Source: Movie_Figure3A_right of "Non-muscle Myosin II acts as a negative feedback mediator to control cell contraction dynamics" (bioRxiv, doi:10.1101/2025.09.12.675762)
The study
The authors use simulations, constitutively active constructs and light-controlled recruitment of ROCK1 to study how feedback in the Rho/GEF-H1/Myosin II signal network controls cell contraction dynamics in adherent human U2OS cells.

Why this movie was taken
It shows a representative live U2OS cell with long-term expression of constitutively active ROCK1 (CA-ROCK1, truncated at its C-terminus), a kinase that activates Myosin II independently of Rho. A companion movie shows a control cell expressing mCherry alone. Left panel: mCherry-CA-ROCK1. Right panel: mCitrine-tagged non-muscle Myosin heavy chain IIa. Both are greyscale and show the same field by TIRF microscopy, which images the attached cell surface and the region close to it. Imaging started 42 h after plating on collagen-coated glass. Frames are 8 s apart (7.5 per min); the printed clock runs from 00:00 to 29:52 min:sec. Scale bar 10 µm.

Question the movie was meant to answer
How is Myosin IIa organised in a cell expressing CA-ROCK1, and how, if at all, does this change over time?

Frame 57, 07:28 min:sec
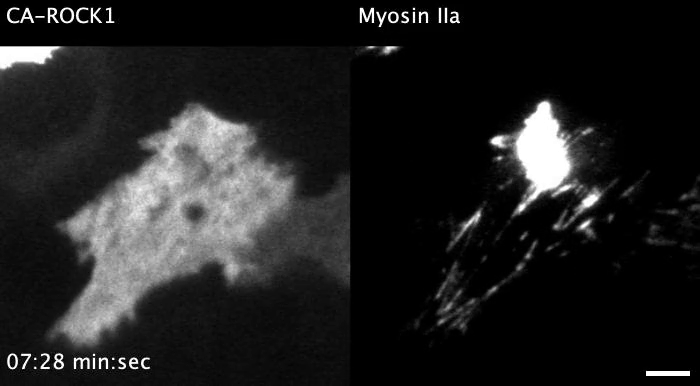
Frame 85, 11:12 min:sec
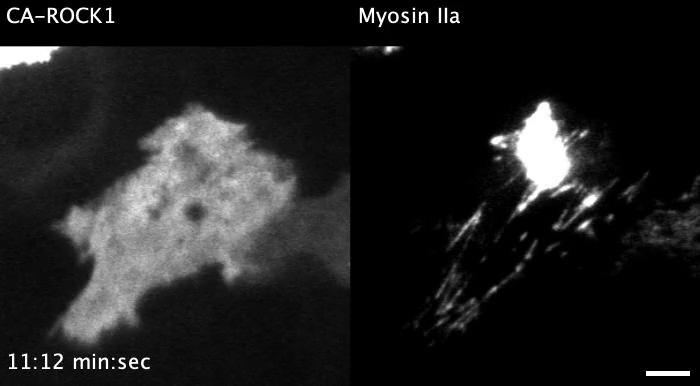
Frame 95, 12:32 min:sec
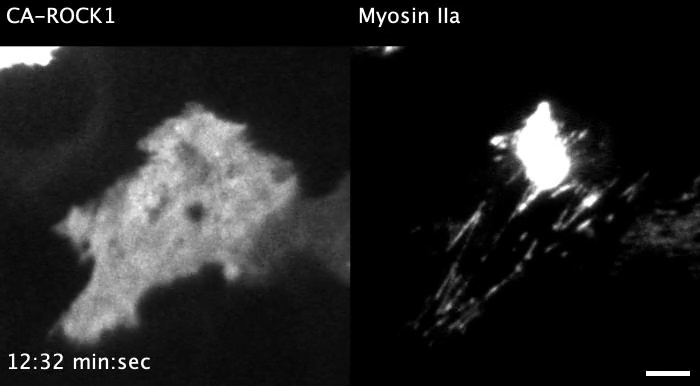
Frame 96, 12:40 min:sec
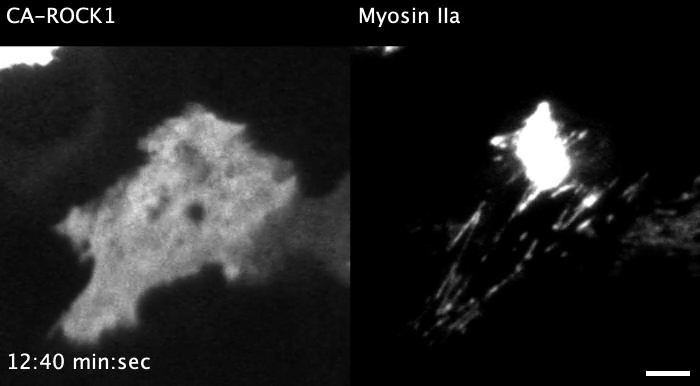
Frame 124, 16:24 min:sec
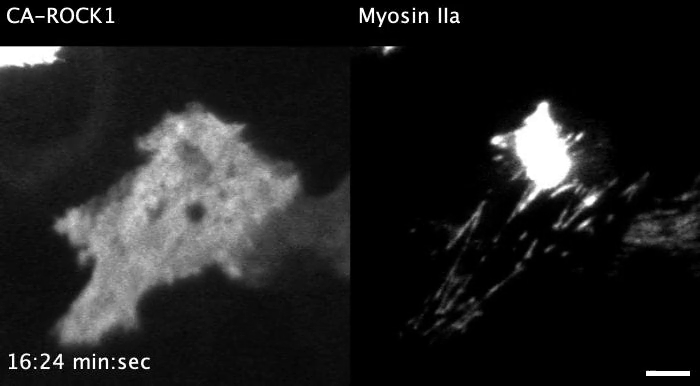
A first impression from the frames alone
A weakly expressing neighbour builds a myosin array that never pulses off, turning a diffuse patch into parallel bundles. Seen: the neighbour has only a few streaks at first. A fine haze appears at about 7 min, becomes a broad patch by 11 min, a compact streaked band by 16 min and separate bundles by 24-30 min. Earlier notes found no matching CA-ROCK1 rise and a receding free margin. Known: Rho-driven pulses in control U2OS cells rise and fall within minutes. Inference: this looks like a slow, one-way transition from a low-myosin to a high-myosin state. Low CA-ROCK1 could push the network past a switch point, where myosin added by feedback is captured into bundles and no longer released. It may be the movie's most informative event, because the bright cell had already reached its final state before imaging.

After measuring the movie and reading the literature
Neighbouring cell slowly builds a lasting myosin array
In one partly visible, dimmer neighbouring cell, the motor protein myosin builds up over about 15 minutes into a banded patch that mostly persists to the end of the movie, longer than any patch in the one control cell; this most resembles ordinary stress-fibre assembly, and its cause was not tested.

First, the limits. This is one event in one partly visible cell. The tests that the switch idea needs (Rho and actin signals, graded CA-ROCK1 levels, reversal with a ROCK inhibitor) cannot be run on these movies.

Adherent U2OS cells can recruit Myosin IIa in pulses lasting minutes (Fig 1). This movie was taken for a bright CA-ROCK1 cell with one large myosin mass. At the right edge, about 16 um of a dimmer neighbour is visible, and there myosin does something slower.

The event is real. Mean signal in the neighbour's band climbs from 2.8 to about 37 display units, mostly between 7 and 20 min, without saturation, while mCherry-CA-ROCK1 in the same place falls slightly. A later patch at the upper right rises in both channels and is at least partly new contact. All 6 neighbour tiles stay above half-maximum for 12 min or more; 0 of 38 control-cell tiles do, with or without the same black-level clipping. That compares one cell with one cell.

The description needs trimming. The array is not fixed 'on': its end nearest the bright cell loses 27% from peak. The bundles do not arise wholly from haze: streaks at similar positions exist at frame 1, and overall alignment shows no net rise. Starting level and true onset are hidden by the clipped black level.

Long dwell is also not special to the dim cell: 4 of 24 tiles in the bright CA-ROCK1 cell reach 12 min, though declining traces inflate that figure. In the other CA-ROCK1 movie with myosin, the 3 of 31 steadily rising tiles lie at the existing focus; that movie lasts only 13 min. So there is no repeat.

The most likely reading (inference) is contraction-linked stress-fibre assembly, possibly prolonged by CA-ROCK1. The margin draws in before and during the rise, and the pattern shows no net sliding, although some streaks drift both ways. In U2OS cells, persistent 'productive' myosin pulses already are known to leave stabilised bundles. The source shows myosin rising through 10 min after sudden ROCK1 recruitment, but no ROCK1 rise is seen here.

A switch is not shown. The source's simulations give graded loss of pulses with CA-ROCK1; a published model allows bistability and fronts, so it is not excluded. Prior pulsing in this cell was never seen.

The paper does not discuss the neighbour. Its Fig 3A includes the patch, but the kymograph misses it. I rate this a new case of a known kind: a hint for a graded-dose experiment, not evidence for a threshold.

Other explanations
1. Stress-fibre assembly in a moving, contracting lamella with no role for CA-ROCK1, about 28%. For: strands pre-exist and the margin draws in first. Against: 0 of 38 control tiles last as long, but that is one cell with no matching lamella.
2. One-way crossing of a low/high-myosin switch (first reader), about 7%. For: sustained rise; bistability and fronts exist in a model of this class. Against: parts already decline; simulated pulse loss is graded with CA-ROCK1 (Fig 2C); threshold and reversal untested; prior pulsing was never seen.
3. Tension from contact with the bright cell, about 6%. For: the array abuts the contact and runs towards it. Against: onset is earlier away from the contact.
4. Focus, TIRF depth or display artefact, about 4%. Against: CA-ROCK1 in the box is flat or falling and a matched black clip does not create long dwell in the control. For: the upper-right patch does rise in both channels; CA-ROCK1 is not an inert volume marker.

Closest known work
Nearest: PMC7877910 (opened in passages): U2OS, TIRF, NMIIA. Same: most pulses are transient, but persistent 'productive' ones yield bundles lasting from minutes to over 1.5 h (half-life about 25 min). Differs: no CA-ROCK1; mostly under the nucleus; individual fibres. Left as new: only the setting, a band filling the 16 um in view, in a cell with moderate CA-ROCK1.
PMC11966648 (opened in passages): Rho/GEF-H1/myosin model with bistability and travelling fronts; theory, and the passages read do not treat CA-ROCK1.
PMC7710677 (opened in passages): GEF-H1 level tunes the oscillating state; no lasting arrays in the passages read.
PMC5477492 (abstract only): light-activated RhoA locally recruits actin and myosin.
PMC4714978 (abstract only): arcs fuse into ventral stress fibres.

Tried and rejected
Duplicated frames, saturation, background change: none found. Parallel CA-ROCK1 rise: absent in the band, present in the upper-right late patch. Black-level clipping as the cause of long dwell: rejected, 0 of 38 clipped control tiles. Import by sliding: no net shift; first registration script failed and was replaced by cross-correlation with a known-shift control. Clean tip-ward wave: half-rise is later only in the tip zone. Rise in global alignment: not found. Late rise in the bright cell's left protrusion: myosin 0.2 to 2.1 with CA-ROCK1 29 to 51, so explained by new contact. Repeat in file08: not found.

